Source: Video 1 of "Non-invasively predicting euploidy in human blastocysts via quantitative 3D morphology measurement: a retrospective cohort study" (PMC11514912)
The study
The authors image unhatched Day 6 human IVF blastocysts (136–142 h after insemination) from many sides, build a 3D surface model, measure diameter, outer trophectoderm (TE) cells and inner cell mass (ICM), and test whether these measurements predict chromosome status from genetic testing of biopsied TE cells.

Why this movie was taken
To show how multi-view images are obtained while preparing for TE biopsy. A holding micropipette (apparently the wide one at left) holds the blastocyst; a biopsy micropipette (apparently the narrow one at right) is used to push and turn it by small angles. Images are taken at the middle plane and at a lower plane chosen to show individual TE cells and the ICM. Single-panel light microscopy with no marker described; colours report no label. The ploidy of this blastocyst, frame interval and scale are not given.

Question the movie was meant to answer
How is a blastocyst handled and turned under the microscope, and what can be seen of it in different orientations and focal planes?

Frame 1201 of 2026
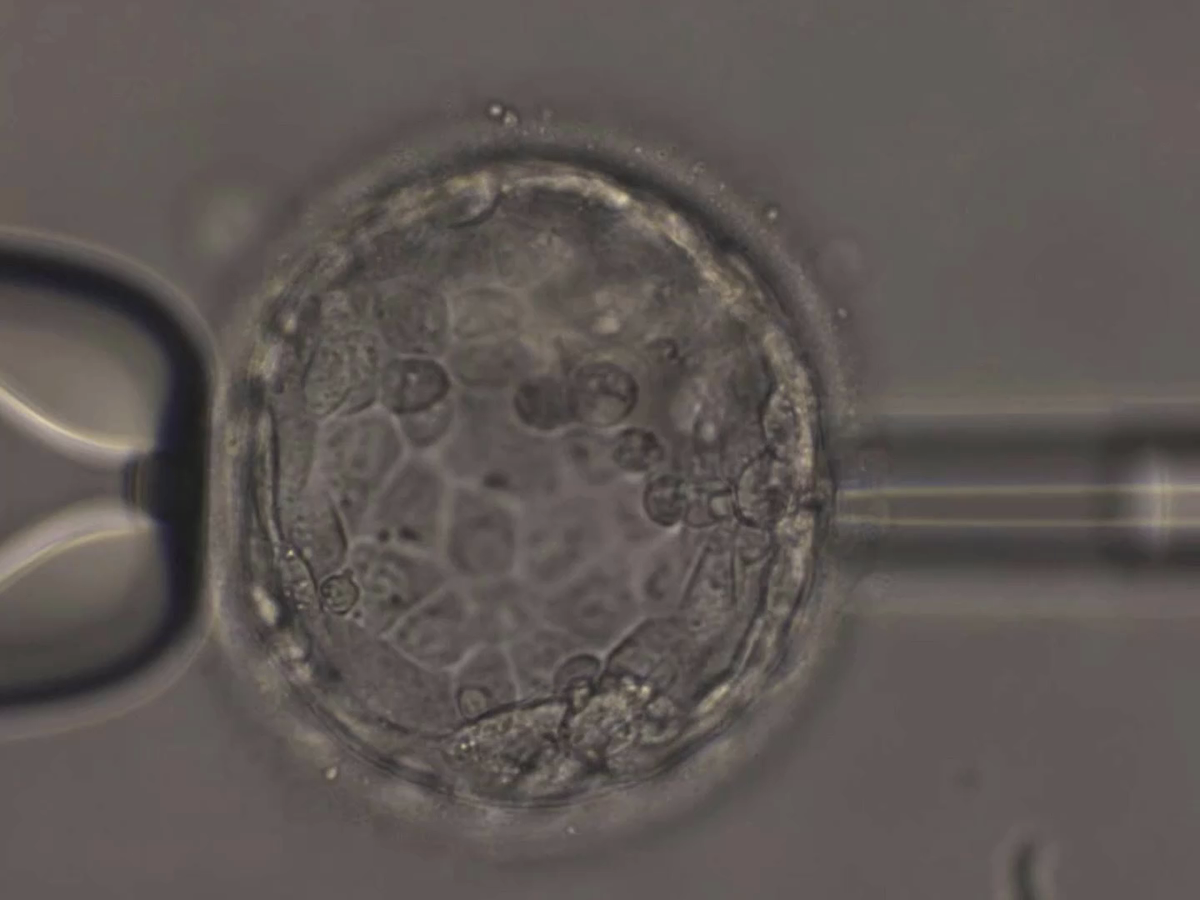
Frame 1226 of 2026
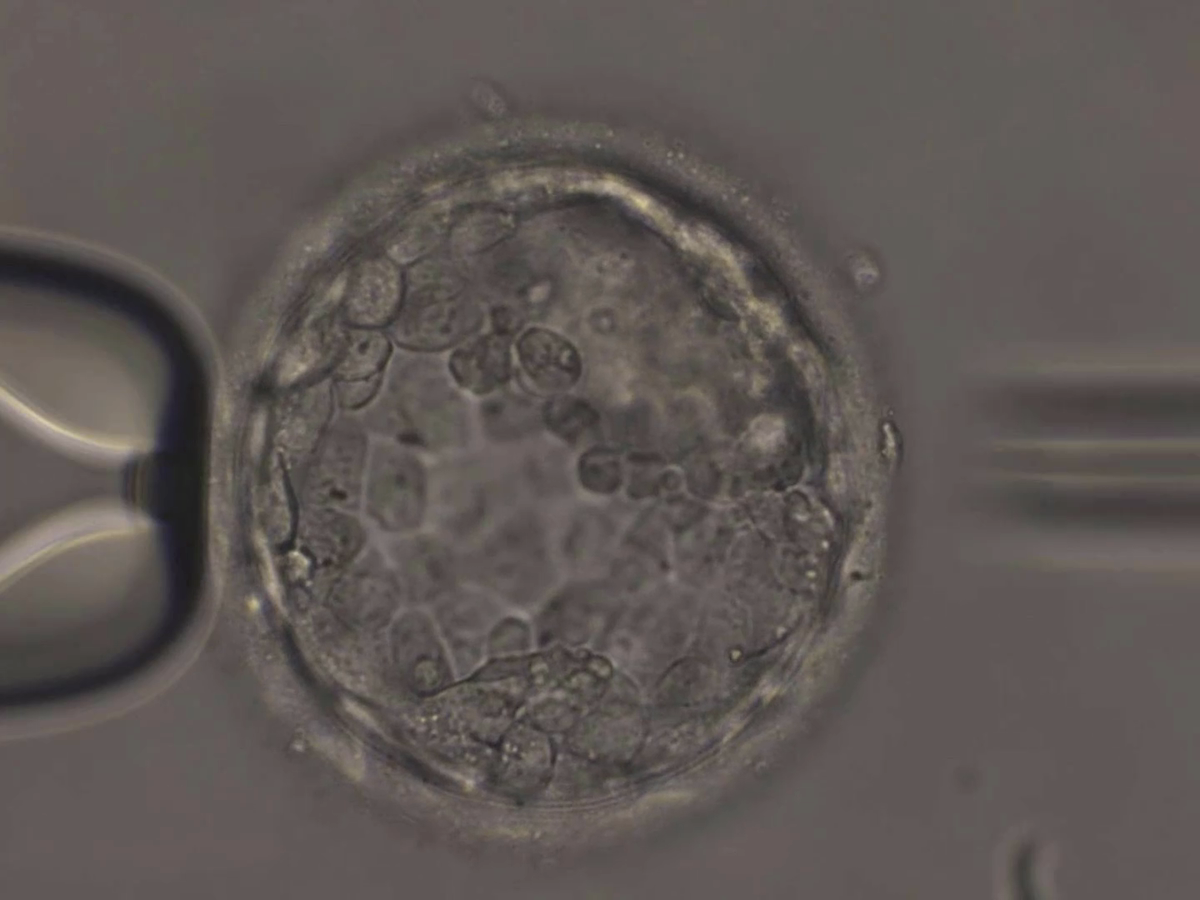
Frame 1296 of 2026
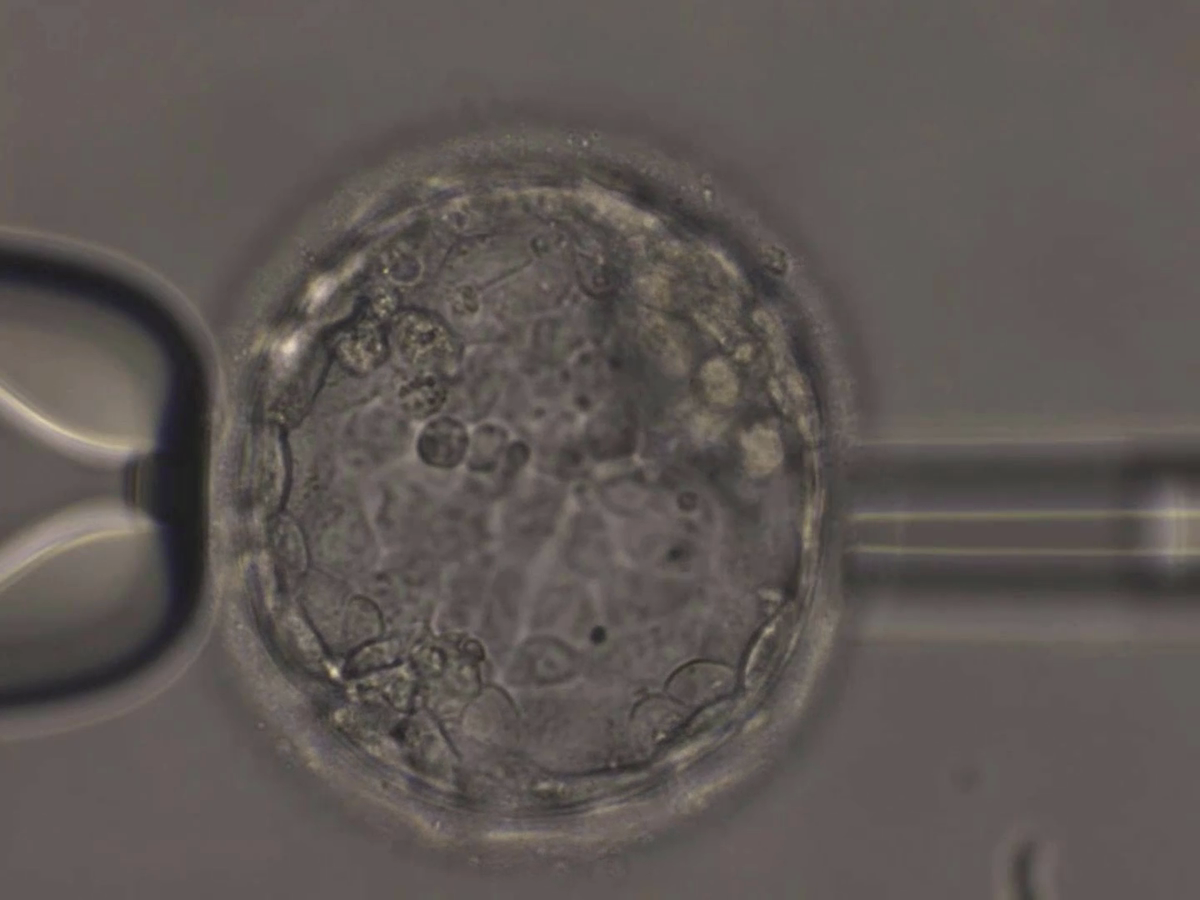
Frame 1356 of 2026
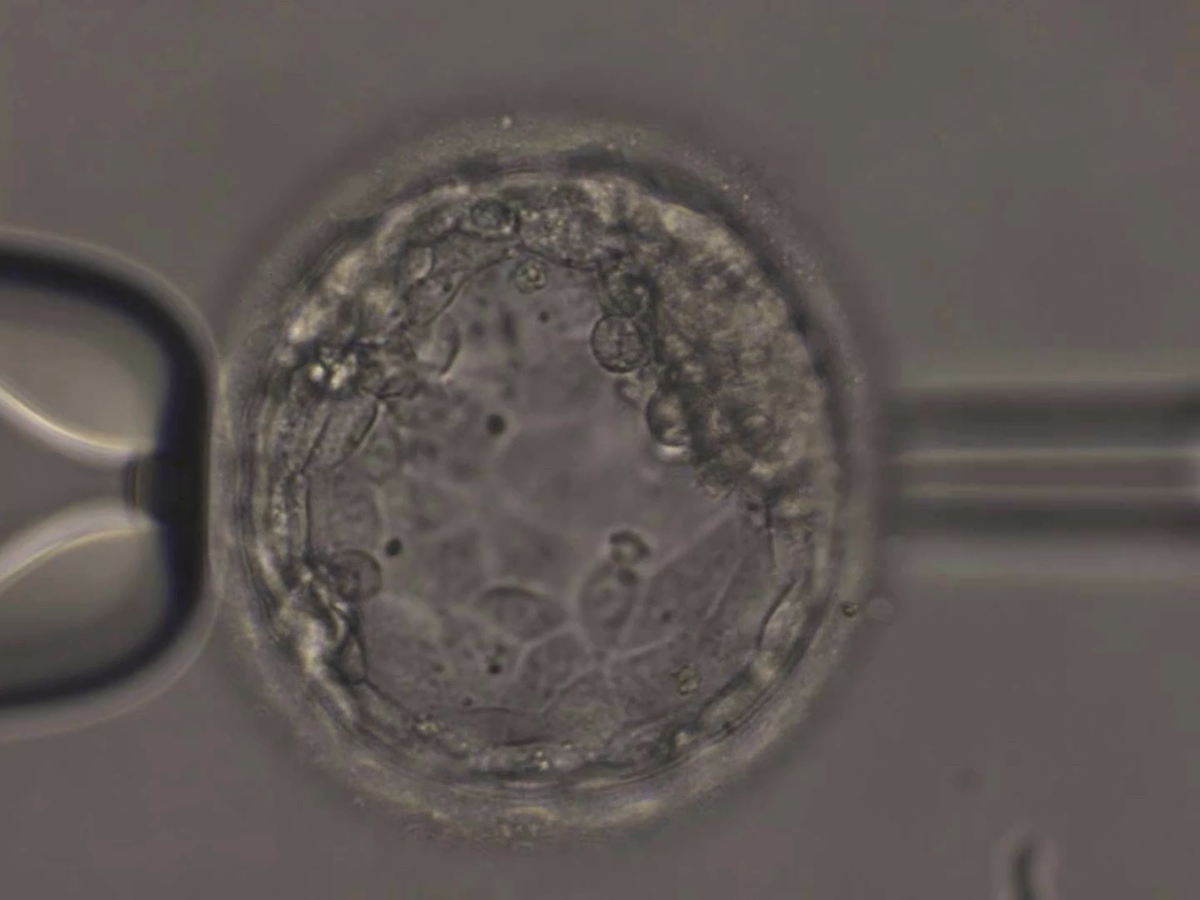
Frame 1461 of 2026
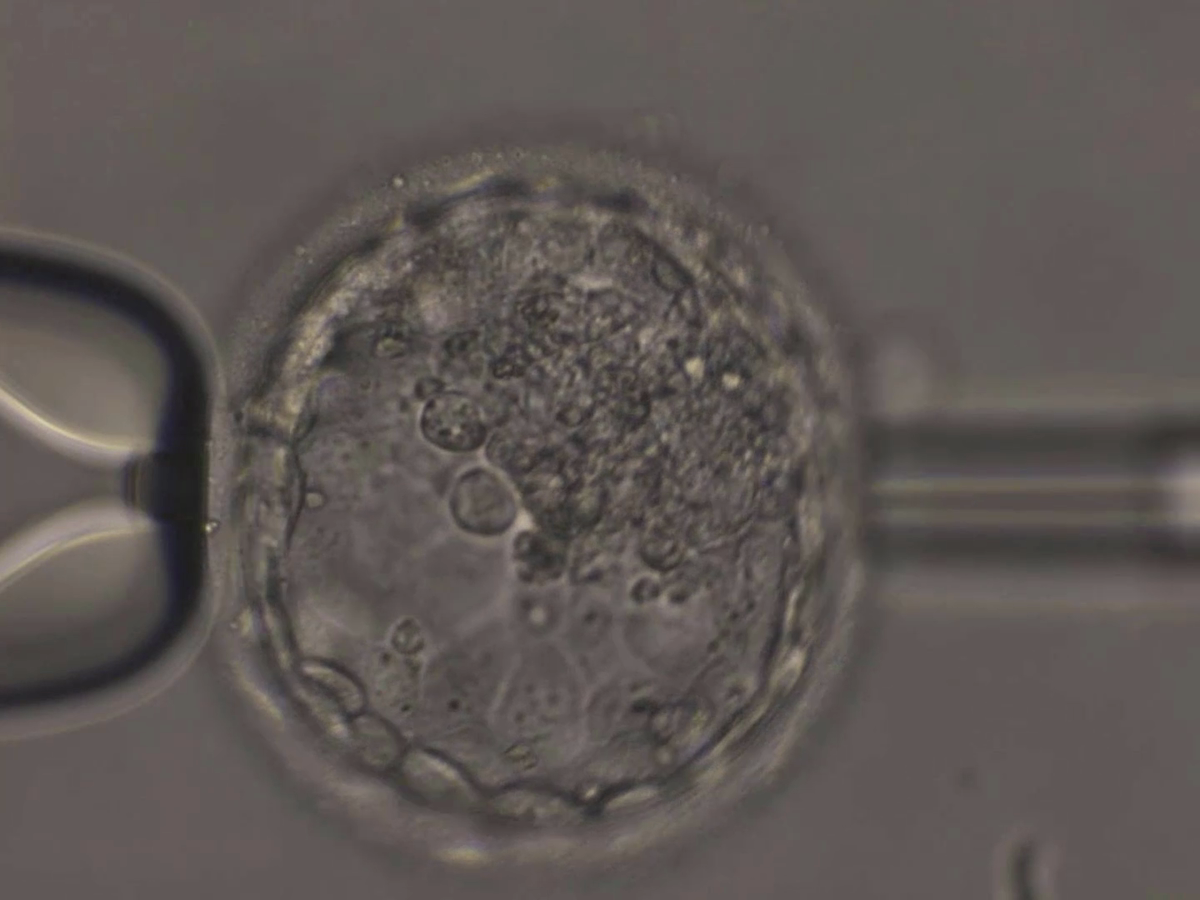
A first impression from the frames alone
Ordered row of rounded, granular or vacuolated bodies on the abembryonic TE. Seen: several near-cell-sized round bodies lie in a row, not scattered. They roll with the TE and return about one full turn later in the same order. When they are in focus, the ICM haze moves the opposite way on the far wall, so they lie roughly opposite the ICM. Known: human blastocysts often contain excluded or dying cells and fragments. Inference: a line could come from successive divisions of one excluded lineage, from cells caught along a fold or groove, or from a fragmented cell held by one tether. Loose debris is unlikely, because it should reshuffle during more than twenty pushes.

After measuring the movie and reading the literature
Row of degenerating-looking bodies lining a blastocyst's cavity
In one rotating human blastocyst, a chain of about six round, often grainy bodies stays at the same place on the outer cell layer, mostly on its inner side, and returns in the same order about one turn later; they are probably ordinary retained dying or excluded cells, but this could not be tested.

What the movie cannot test comes first: whether these bodies are dead, excluded, clonal or tethered. There is no DNA, membrane or death marker and no earlier history, and I did not test whether the row is straighter than chance.

A blastocyst is a hollow ball: a thin trophectoderm (TE) around a fluid cavity, with the inner cell mass (ICM) at one side. Cells that fail to integrate or that die often stay with the embryo. The first reader saw a row of round bodies on the TE away from the ICM.

The row is real in this one embryo. About six bodies form a bent chain in frames 1157-1313 and again in 1741-1969. When second-pass frames are turned back onto the first using TE borders only, with the row masked, 7 of 9 body comparisons match within 6-12 px, and the whole chain matches better than random rotations in both pairs (0.36 and 0.25 against 99th percentiles of 0.14 and 0.16). Two comparisons, D near the rim and E, were not localised. The hand-marked order fits best in 2 of 2 pairs, narrowly in the second. Loose debris is therefore very unlikely.

Rotation also gives parallax, since deeper-lying objects move less per push. TE patches follow the fitted sphere (median relative radius 1.00). 16 of 20 well-matched body measurements fall below 0.96 (median 0.87), and 5 of 6 bodies have an inward median, one from a single value. Against this, B conflicts (0.86 and 1.12), E once gave 1.16, and in the second pass only 3 of 7 values are inward; counting poor matches, 24 of 35 are inward. Rim views put the profiles inside the TE contour. I conclude that most of the bodies sit on, or bulge from, the cavity face. Their angle to the ICM is about 124-138 degrees: mural, not the opposite pole.

The embryo carries similar bodies and a granular clump elsewhere, and other patches also gave inward values, so the chain is one cluster among several. Retained dying or excluded cells and fragments are the best explanation (about 0.7); living TE cells bulging inward are the main rival (about 0.2). Lineage, groove and tether ideas remain open.

The source paper does not mention the bodies in the text, figure and supplement parts examined; its other movie shows a different embryo. The nearest paper opened reports debris expelled by 112 of 175 human blastocysts, outside the embryo. What is left as new is the arrangement in one embryo, which is a modest addition.

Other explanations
1. Living TE cells rounded up or bulging into the cavity. For: near-cell size, inward position, fixed to the wall. Against: vacuolated or granular contents, graded sizes down to about 25 px. About 0.2; a mixture with the main explanation is likely. No test possible without nuclear and death labels.
2. One fragmented cell, or progeny of one excluded cell. For: contiguity, graded size. Against: no history; similar bodies elsewhere. About 0.1, a sub-case of the main explanation.
3. Alignment by a TE fold, groove or cytoplasmic string. For: a thin line in 1833 and 1281. Against: no continuous groove or string seen under the chain. About 0.1 (overlaps with others).
4. Perivitelline debris between zona and TE. Against: 16 of 20 parallax values inside the TE sphere, rim profiles inside the TE contour. For: two values above 1 near the rim. About 0.07.
5. Loose debris, or chance overlap at different depths. Against: same order and place on the second pass, 7 of 9 comparisons. About 0.03.

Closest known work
Nearest opened: PMC7539487: 112 of 175 (64%) time-lapsed human blastocysts expelled debris or fragments. Same: cell-like material retained with the blastocyst. Different: outside the embryo, within the zona, not a row on the cavity side.
PMC11627504 (opened, passages): apoptosis in aneuploid human blastocysts; cites Griffin et al. 2023 for aneuploid cells in the blastocoel cavity. Closest in site, but Griffin was not opened.
PMC10310642 (opened, passages): arrested cells/debris left in the zona after hatching, sequenced. Same difference.
PMC13059644 (opened, passages): ICM and TE fragmentation graded in 1,182 embryos and linked to aneuploidy. Same kind of feature; no row or 3D position in the passages read.
PMC10366360 (opened, passages): cytoplasmic strings from ICM to mural TE; a lead for a tether, different structure.
PMC7813684 (abstract opening only): bovine perivitelline fragments; opposite side of the TE.
Left as new: only the arrangement, one bent chain of about six bodies on the mural TE of one embryo, followed over a turn.

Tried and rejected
Hand-marked TE landmarks for 1157->1793 gave poor residuals (about 18 px, with bodies predicted 22-30 px off) and were replaced by image registration; for 1225->1901 they gave 7.7 px and bodies 3-11 px. First parallax script returned nothing. In a check->1193 failed to register (NCC 0.14); more starts gave 0.53. Circle fits varied between frames, so radius was tested at 285, 305 and 325 px. Searches on cells free in the blastocoel and TE vacuole ultrastructure gave no closer match. Not run: a chance test of the alignment against all bodies in the embryo, and a positive control for parallax on objects known to lie outside the TE. Nothing is claimed that needs them.

